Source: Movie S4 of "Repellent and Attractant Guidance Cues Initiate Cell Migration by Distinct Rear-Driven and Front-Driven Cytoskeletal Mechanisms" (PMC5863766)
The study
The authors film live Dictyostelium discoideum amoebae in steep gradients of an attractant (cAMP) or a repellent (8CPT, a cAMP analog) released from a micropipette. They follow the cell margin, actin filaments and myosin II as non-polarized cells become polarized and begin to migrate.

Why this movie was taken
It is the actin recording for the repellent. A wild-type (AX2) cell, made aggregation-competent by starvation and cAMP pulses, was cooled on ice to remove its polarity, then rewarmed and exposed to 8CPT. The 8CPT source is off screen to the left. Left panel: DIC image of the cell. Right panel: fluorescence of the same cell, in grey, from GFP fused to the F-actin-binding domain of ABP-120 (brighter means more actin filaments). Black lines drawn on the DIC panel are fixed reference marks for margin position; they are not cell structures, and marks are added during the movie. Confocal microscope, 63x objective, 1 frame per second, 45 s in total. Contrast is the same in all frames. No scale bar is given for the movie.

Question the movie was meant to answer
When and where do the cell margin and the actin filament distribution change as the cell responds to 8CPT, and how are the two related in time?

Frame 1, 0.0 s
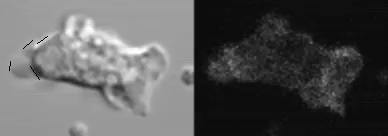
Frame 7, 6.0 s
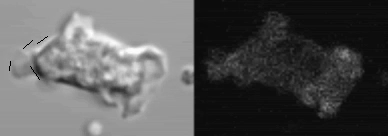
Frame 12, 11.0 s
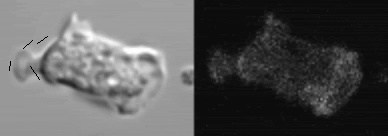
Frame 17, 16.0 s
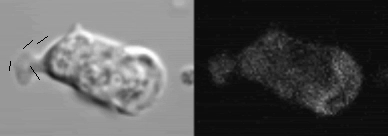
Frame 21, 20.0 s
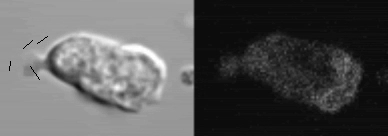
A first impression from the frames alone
Early withdrawal is not confined to the repellent side: the far lower projection also draws in, and its F-actin rises as it does. Seen: in the first 5-7 s the tip of the far lower projection slides back toward the cell body by roughly a tenth of cell length, at least as far as the source-facing shoulder moves. The flank lobe also starts narrowing. ABP-120 reporter becomes concentrated at this far corner by 7-11 s, during or just after the withdrawal. The earlier notes called this only a change of shape. Inference: the first response may be a cell-wide 'cringe' that simplifies all lobes, with direction emerging later from where F-actin is kept. F-actin enrichment at the future front could then begin as a contractile or condensing cortex and only later support protrusion. No pre-stimulus frames are shown, so this could also be ordinary lobe turnover after rewarming.

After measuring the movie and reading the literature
Far-side lobe reshapes before the cell polarizes
In one amoeba, a lobe on the side facing away from the repellent shifts sideways and briefly brightens for F-actin, but its region gains area, and the paper already pictures this lobe among the temporary bulges seen before a cell picks a direction.

This concerns one cell. Nothing available tests whether 8CPT caused the event: there are no frames before the repellent, no buffer control, no second 8CPT cell with an actin channel and no myosin channel here.

What is seen. In the first seconds the tip of the lower lobe, on the side away from 8CPT, slides 8-13 pixels (5-8% of cell length) and changes from wedge to blunt end. The slide is sideways, not inward: downward reach stays at 46-48 pixels. Its side notches fill, so the far-lower sector gains area. Between frames 2 and 8 it lost 99 and gained 230 pixels, and the sign holds in six of six outlines, including one from DIC. Whole-cell area is flat to frame 9, while the same method detects the later shrinkage. Against this, the neighbouring far-upper margin does lose area, so 'withdrawal only at the source' would be too strong. Early source-side loss appears in fluorescence outlines but not in the DIC outline.

The reporter does rise in the corner: relative to mid-body, 1.94 to 2.37 by frames 7-9, back to 1.94 by frames 13-15. Raw signal stays partly raised, and the far-upper lobe behaves the same way (2.06 to 2.35 to 1.92) although its right edge is still. Total far-end signal is nearly flat. The rise is thus not specific to a withdrawing lobe, and thickness cannot be excluded.

What the paper says. Cells were already in the gradient when filmed. Figure 3B matches frames 1 and 6 to -6 and -1 s before symmetry breaks. Figure S1B pictures this cell with this very lobe arrowed, among delocalized protrusions seen before polarization; such unstable changes 'do not break symmetry'. One inconsistency counts against a clean split: the Movie S4 legend starts rear retraction at movie time zero, so lobe reshaping may overlap it.

Repeat. In the one other 8CPT movie, far bottom extent is steady while the source arm shortens; the mask is coarse and part of the cell is clipped. Zero of one repeats.

Verdict. The seen part is partly confirmed. The proposed cell-wide 'cringe' followed by actin-guided direction is not supported. Ordinary lobe turnover, perhaps helped by contents moving forward, fits best, but that cause is inferred. The nearest paper opened is the source itself; only the unplotted corner rise, in one cell, is left as new. Interest is low.

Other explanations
1. Cell-wide cringe triggered by 8CPT (about 8%). For: tip, far-upper margin, flank and source outline all change within 8 s. Against: whole-cell area flat to f9 and far-lower sector grows; frame 1 is not stimulus onset; mmc3 far bottom extent steady at 181-183 px to f36 while its source arm withdraws, though its left lobe trims 235 px in f2-6. Not excluded: a shape simplification at constant area.
2. Smoothing as rear contraction pushes contents forward (about 40% as a contributor, compatible with the main reading). For: notches fill; legend says the prospective front is encroached on from behind. Against: the legend dates this to 2-3 s of playback (20-30 s real), later than this event; cause not tested.
3. Condensing contractile cortex at the future front (about 7%). For: local reporter rises with tip movement and the fixed box stays bright to f16-18. Against: box area rises too, and the far-upper lobe, whose right edge is still, behaves alike; no myosin channel.
4. Thicker cytoplasm or focus as sole cause of brightening (about 20%). For: cell body advances into the lobe, no reference channel. Against: signal is a compact corner spot.
5. Noise: per-frame ratio is noisy, but the 3-frame means and fixed box agree; under 10% for the whole rise (judgement, no test).

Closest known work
Nearest: PMC5863766 (opened), the source paper: same cell and lobe, says transient delocalized protrusions and retractions precede polarization. Left as new: only the corner's brief ratio rise and the area accounting, in one cell. PMC7725310 (opened, selected passages): pseudopod start/stop kinetics, branched F-actin in protrusions versus inhibitory parallel F-actin/myosin cortex; no repellent, not this event in passages read. PMC3795335 (opened): searched words for cringe/biphasic gave no match, so no test. PMC6926487, PMC5800805: abstract openings only. Searches for cringe and for 8CPT showed no repellent-triggered cell-wide contraction in the openings listed; this is a limited search.

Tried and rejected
Net retraction of the far-lower region: rejected in 6 of 6 masks (thresholds 19, 21, 23, 26, 30 and DIC). Whole-cell shrinkage in first 5-7 s: rejected at thresholds 19-26 and in DIC; threshold 30 drops 5% from f6 through lost dim flank pixels. Withdrawal-specific actin rise: rejected, far-upper lobe rises similarly. First-pass tip intensity (1.40 to 2.04) replaced by eroded-mask ratio, because a narrow tip is edge-diluted. My earlier statement that source-side loss is established in f2-8 is narrowed: fluorescence shows it, DIC outline does not. My earlier statement that the corner signal fully reverts is narrowed: only the ratio does. mmc3 far bottom: steady at 181-183 px; the left-lobe trim in f2-6 is mainly a fine projection by eye. Bleaching, splice, saturation: none that explain it.

